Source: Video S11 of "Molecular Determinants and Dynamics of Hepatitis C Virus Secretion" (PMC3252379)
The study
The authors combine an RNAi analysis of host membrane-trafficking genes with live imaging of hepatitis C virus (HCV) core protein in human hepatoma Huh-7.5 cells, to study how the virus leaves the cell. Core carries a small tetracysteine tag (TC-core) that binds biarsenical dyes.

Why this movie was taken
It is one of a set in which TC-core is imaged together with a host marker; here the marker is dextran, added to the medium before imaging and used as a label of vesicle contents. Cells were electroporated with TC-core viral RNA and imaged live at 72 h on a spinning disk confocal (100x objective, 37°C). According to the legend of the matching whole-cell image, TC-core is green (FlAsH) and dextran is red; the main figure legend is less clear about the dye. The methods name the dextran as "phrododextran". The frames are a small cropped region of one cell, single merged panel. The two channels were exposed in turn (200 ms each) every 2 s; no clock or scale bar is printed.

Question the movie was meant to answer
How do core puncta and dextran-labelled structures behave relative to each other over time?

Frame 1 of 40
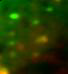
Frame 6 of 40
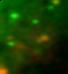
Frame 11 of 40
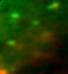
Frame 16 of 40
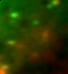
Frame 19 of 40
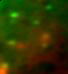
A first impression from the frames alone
The fast core punctum may have left the central dextran structure, carrying core from one dextran compartment to another. The notes could not trace where the fast punctum came from. In frame 6 the central structure still has a core-rich extension on the side facing the large body. In frame 7 the extension is gone, and two faint core spots lie just beyond that side. One is near a faint spot present since frame 1; the other seems new and lies toward the large body. The frame 8-11 run continues roughly along the same line, with the early steps similar in size and the later ones shorter. If these are one object, core separated from a dextran-bearing structure and was delivered to another within about 10 s, leaving most of the dextran behind. Sorting of core from dextran, or a core punctum releasing from a vesicle surface, would fit. The frame 6-7 link is inference: the spots are dim, and the extension could have lost focus as another punctum came into view.

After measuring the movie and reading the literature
Viral core spot may leave dextran-bearing structure
Once, in one cell, a small bud of hepatitis C core protein vanished from the side of a dextran-labelled structure as a similarly bright spot appeared nearby and ran toward a larger dextran-rich body, but a link between the two is only somewhat more likely than not.

This rests on one event in one cell, and the decisive tests (membrane marker, volume imaging, uncompressed channels, a second dextran movie) cannot be run here. The controls that I could run did not add independent support.

What is seen: in frames 1-6 the central dextran structure has a second core peak on the side facing the large body. Between frames 6 and 7 that peak's core flux drops from 1154 to 183 while the main body drops 22%; its red signal drops too, strongly in a local average and less in a two-peak fit. In frame 7 a core spot is present at (32,49), a place that is dark in other frames. Spots then follow at (22,57), (16,63), (13,67) and (12,69). From the extension this would be a nearly straight path of shortening steps, with core flux close to what the extension lost. The first reader's description is therefore right.

Whether these are one object is inference. The frame-7 and frame-8 spots look unique only with a 4-5 px neighbour radius; at 6 px each has a faint neighbour, and a general test for sudden losses and appearances did not pick them out. Those neighbours are the rivals. One is a fading spot, missed by the first reader, that ends 5 px from the frame-8 position; the authors' line in Figure S10 runs back to it. The other is the persistent spot beside the frame-7 position, brighter in frames 6-7 than in frame 8. Neither explains the loss of the extension, and the fading spot would have to reverse and brighten, so I still favour departure from the central structure, at about 55%. A displaced red signal in frame 8, which seemed to give direction, is no stronger than in many comparison windows and is dropped.

The biological reading needs trimming further. Sorting of core from dextran is not supported: the extension was double-labelled, and red is present at the runner in frames 9-10, though little or none is detected in frames 7-8. Delivery is not shown: a core punctum remains resolved at the rim of the large body and one travels away in frames 21-30, the trip that the authors plot in Figure 9E.

The paper reports co-transport with dextran in 33 of 40 moving puncta and no such departure. Motile core puncta and passage of core through endosomes are already published. What is left as new is one candidate event, seen in none of the three other co-imaged movies by a weak search.

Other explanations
R1, about 18%: the slow faint spot (frames 1-7) is the runner. FOR: 5 px from the frame-8 spot; the authors' line in Fig S10 runs back onto it. AGAINST: fading 39 to 12, then it would have to reverse and brighten to 28 and 44; leaves the frame-7 spot and extension loss unexplained. Whether it persists after frame 8 could not be settled: residual fits are unstable.

R4, about 14%: the runner came from the persistent spot at (37,51). FOR: that spot is brighter and broader in frames 6-7, has a weak second component in frame 6, and is weaker in frame 8; the frame-7 spot is only 6 px from it. AGAINST: a one-peak fit recovers in frames 9-10 (1109, 952), and it leaves the extension loss unexplained.

R2, about 10%: the extension lost focus as an unrelated punctum came into view. FOR: main-body core amplitude declines 64 to 22 in frames 6-12; the peak-loss control did not single out the extension. AGAINST: 84% loss in one step vs 22% for its neighbour.

R3, about 3%: compression or noise. Core spots in frames 7-8 are about 5 times local noise and no spliced frame is seen. Block artefacts do make dextran content unreliable.

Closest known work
Nearest, opened: PMC3252379 (the source; passages and figures). Same movie, core co-transport with dextran, bidirectional saltatory runs; no departure from a dextran structure.

PMC3197604 (opened, passages): motile core puncta on microtubules as a post-lipid-droplet form; different donor, and no endocytic tracer in the passages read.

PMC4048239 (opened, passages): NS5A-core complexes pass through early to late endosomes; co-staining, EM and fractionation in the passages read, not a live transfer.

PMC10411793 (opened, passages): live microtubule-dependent co-traffic of ApoE with CD63 endosomes, and of NS5A/E2 with ApoE; no core/dextran departure in the passages read.

Abstracts only: PMC4984645, PMC10747773 (endosomal HCV release); PMC9359993, PMC8186482 (kiss-and-run and fission between endosomes).

Left as new: one candidate live departure of core from a dextran-positive structure, and a possible different origin for the authors' tracked punctum.

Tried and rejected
Isolation of the frame-7 and frame-8 spots as a chance test: holds at 4-5 px, fails at 6-8 px, so withdrawn as proof.

Sudden loss or appearance as a focus control: did not single out the extension or the frame-7 spot.

Dextran lag as proof of direction: frame 8 red excess peaks at (26,55), but 38% of 504 comparison windows (10% of 120 in frame 8) reach that value, and frame 7 has none (0.4); rejected. The lag is real for one fast punctum in S10.

Core leaving dextran behind: not supported, not fully excluded.

Delivery: a punctum stays resolvable and one leaves; body core signal shows no lasting step up in frames 9-13 (116, 121, 112, 116, 119).

Search of other movies: insensitive.

